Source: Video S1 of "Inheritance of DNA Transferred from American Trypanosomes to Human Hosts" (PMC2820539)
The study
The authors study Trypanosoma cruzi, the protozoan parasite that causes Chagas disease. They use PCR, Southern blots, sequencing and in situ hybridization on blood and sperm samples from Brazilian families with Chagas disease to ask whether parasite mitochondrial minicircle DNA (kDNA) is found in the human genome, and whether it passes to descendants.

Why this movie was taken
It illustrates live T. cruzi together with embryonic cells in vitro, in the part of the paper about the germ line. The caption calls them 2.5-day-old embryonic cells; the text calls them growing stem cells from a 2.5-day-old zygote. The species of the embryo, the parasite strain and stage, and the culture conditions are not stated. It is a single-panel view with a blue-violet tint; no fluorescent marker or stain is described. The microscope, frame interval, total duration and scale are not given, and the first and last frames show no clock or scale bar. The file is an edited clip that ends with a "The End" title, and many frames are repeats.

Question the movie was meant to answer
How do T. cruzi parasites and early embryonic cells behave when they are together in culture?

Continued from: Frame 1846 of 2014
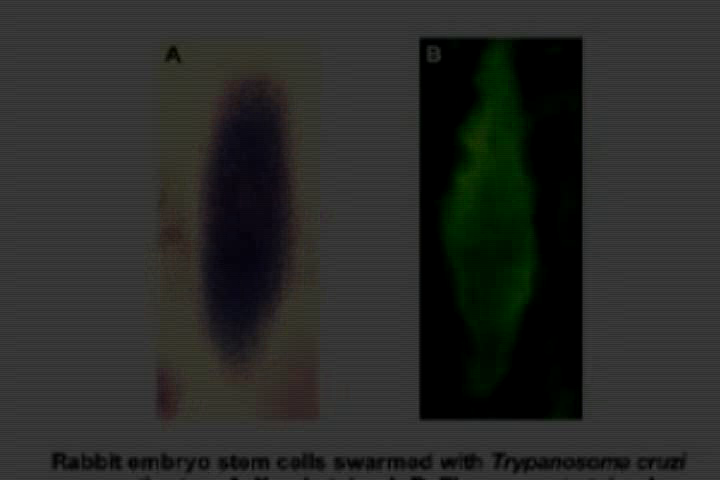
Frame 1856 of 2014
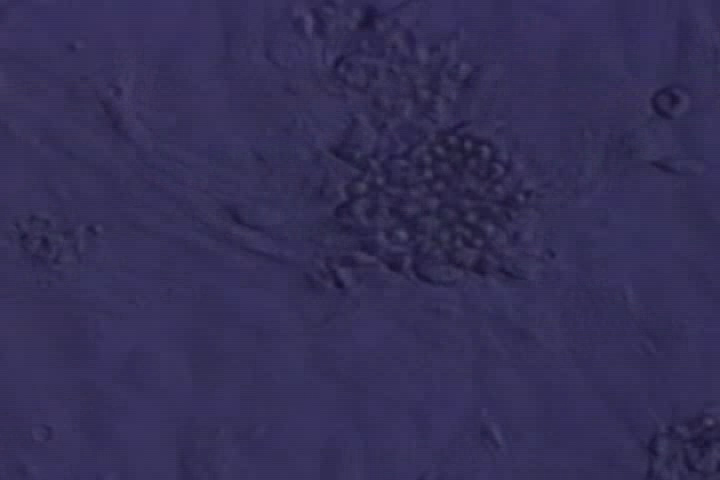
The living embryonic colony is back, and it is the one from before the stained cells: the compact mound, its loose extension, the bundle of long cells, the single round cell and the tapering cell are all in the same arrangement. The movie is playing the earlier recording again, without the nest label, so nothing here follows from the infection shown in the stills.

The lens-shaped swelling still lies along the bundle where the authors marked amastigote nests. Its smooth, narrow taper suits a spindle-shaped cell bulging around its nucleus at least as well as a parasite-filled cell, and no separate amastigotes are resolved.

In other host cells, a mature nest ends when the cell ruptures and releases swimming trypomastigotes. Here no cell bursts and nothing swims as the shot fades in. The granular cluster beyond the bundle stays put, so it could be a dying cell or old rupture debris. The interval is too short to rule out slower parasite activity.

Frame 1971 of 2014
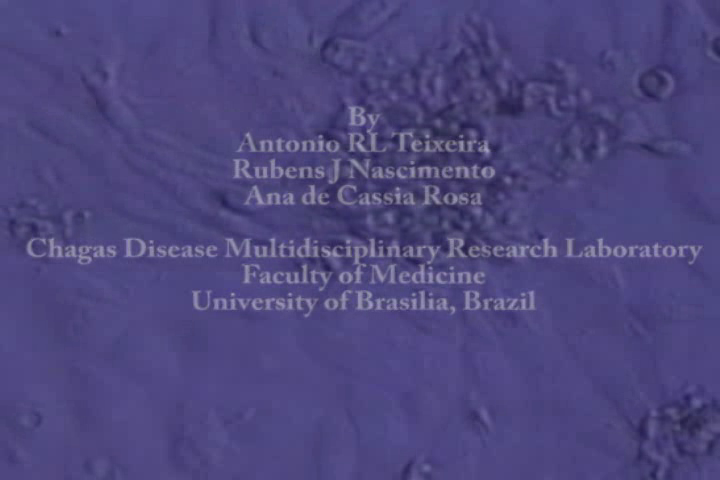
The same colony is shown in its second state, but this is the earlier pair of overlapping views played again behind the credits, so nothing new has happened to the cells. Rounded, angular and elongated bodies lie in a ragged band above the mound and between it and the tapering cell, and they appear during a dissolve, so their arrival was not filmed.

Setting the two states against the same landmarks clarifies the difference. The loose mass that lay farther out beyond the mound in the first state has largely gone from there, which uncovers an elongated granular cell, while ragged pieces now lie nearer the tapering cell. Loose cells have therefore probably been displaced or rearranged between recordings, rather than simply added. Focus also differs: a blurred, textured patch already lay beside the tapering cell in the first state, and the granular cluster beyond the bundle keeps nearly the same layout and looks different mainly in sharpness. The movie does not say which recording came first.

Movement of the medium, handling or weak adhesion could shift such material, and so could cell death from infection or ordinary culture; there is no uninfected control. Nothing swims, and no nest is seen to rupture.

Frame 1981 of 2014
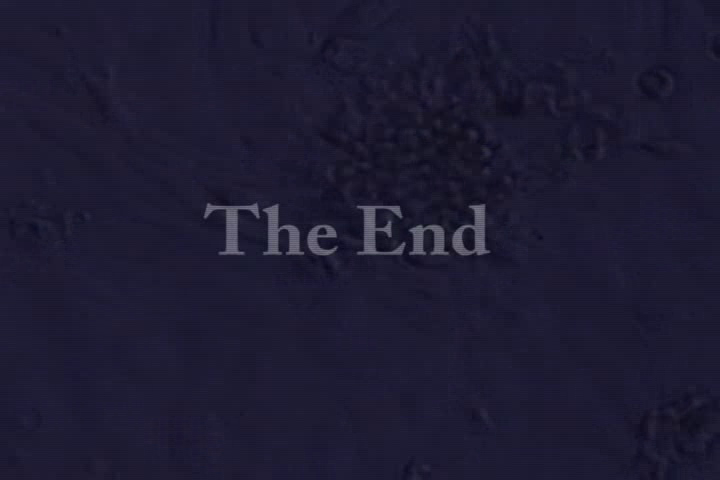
The embryonic colony did not visibly change before the movie faded out: the round cell, the tapering cell, the ragged bodies and the neighbouring colony all keep their shape and place, and nothing swims or bursts. As the credits clear, the mound's core still appears as closely packed rounded cells. The looser bodies therefore lie mainly around its edge, which argues against wholesale lysis of the colony, though it cannot say whether the packed cells are healthy or infected.

Taken together, the movie shows embryonic cells growing as mounds with adherent, spread cells around them. It shows probable live parasites near those cells: one wriggling along a ragged colony margin, one moving to a process of a spread cell, and a thread beating like a flagellum beside a rounded cell. It supports infection of some elongated cells through the authors' nest label and, more strongly, the granule-filled cell in the stills. In other host cells, such nests arise from entry, escape into the cytosol and repeated division. None of those steps was filmed here, and neither parasite release nor kDNA transfer to the host genome was shown.

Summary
In other host cells, *T. cruzi* enters, escapes into the cytosol and multiplies as amastigotes before motile trypomastigotes burst out. Here the potential hosts are embryonic cells from separate specimens, with no time scale. Frame 1 shows a compact colony with spread, adherent cells, and frames 141–231 a still picture of a rabbit embryo labelled two days post coitus. In frames 321–891, a mound of packed cells holds its shape above flatter cells, which are outgrowth or a feeder layer. A small motile body wriggles at its ragged margin (frames 321–661, partly replayed enlarged from about frame 471) and is lost at the packed cells. Among sparse spread cells (frames 916–1361), a thread beats beside a rounded cell, and another small body travels to a cell process and stays there.

The authors mark amastigote nests in elongated cells beside another mound (frame 1631). Stills in frames 1766–1846 show a granule-filled elongated cell that fits intracellular multiplication. The marked colony appears in two states (frames 1381–1741), replayed behind the credits (about frames 1856–1981), with its core still packed. No division, parasite entry or release was identified.

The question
The movie answers this partly. Probable live parasites move close to embryonic cells, at a colony margin (frames 321–661) and among spread cells (frames 916–1361), while the host cells keep their shapes and adhesions apart from slight rocking of loose cells. Their shape changes, wriggling and flagellum-like beating suit trypomastigotes, but without a label, scale or resolved anatomy, and without a parasite-free control, their identity is not certain. Contact looks likely; attachment and entry are not shown. Intracellular infection rests on the authors' nest label (frame 1631), where I could not resolve amastigotes, and on the stills (frames 1766–1846), where the granule-filled cell makes infection of some cells plausible. Entry, multiplication, release and kDNA transfer were not filmed, so the movie cannot settle them.

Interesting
1. The thread beside the rounded cell beats from a fixed base throughout frames 916–1361. It may be the flagellum of a parasite attached by its body; a host cilium is the main alternative. I am sure of the beating, less of its owner. High-magnification imaging with a parasite label and timed frames would show whose it is and how fast it beats.

2. Both the marked nests and the stained candidates are in elongated cells, not packed mounds. Spread or differentiating cells may admit parasites more readily, or mounds may hide them. Confidence is low. Counting amastigotes in confocal sections, with markers for pluripotency and differentiation, would test this, using dissociated mound cells to control for access.

3. Loose material around the marked colony lies differently in its two states (frames 1381 and 1741), while the core stays packed. It appears mainly displaced, with some difference in focus, so it is weak evidence for cell loss. Infection, ordinary culture death or handling could each loosen edge cells. Continuous time-lapse of infected and uninfected colonies with a death dye and fluorescent parasites would separate these.

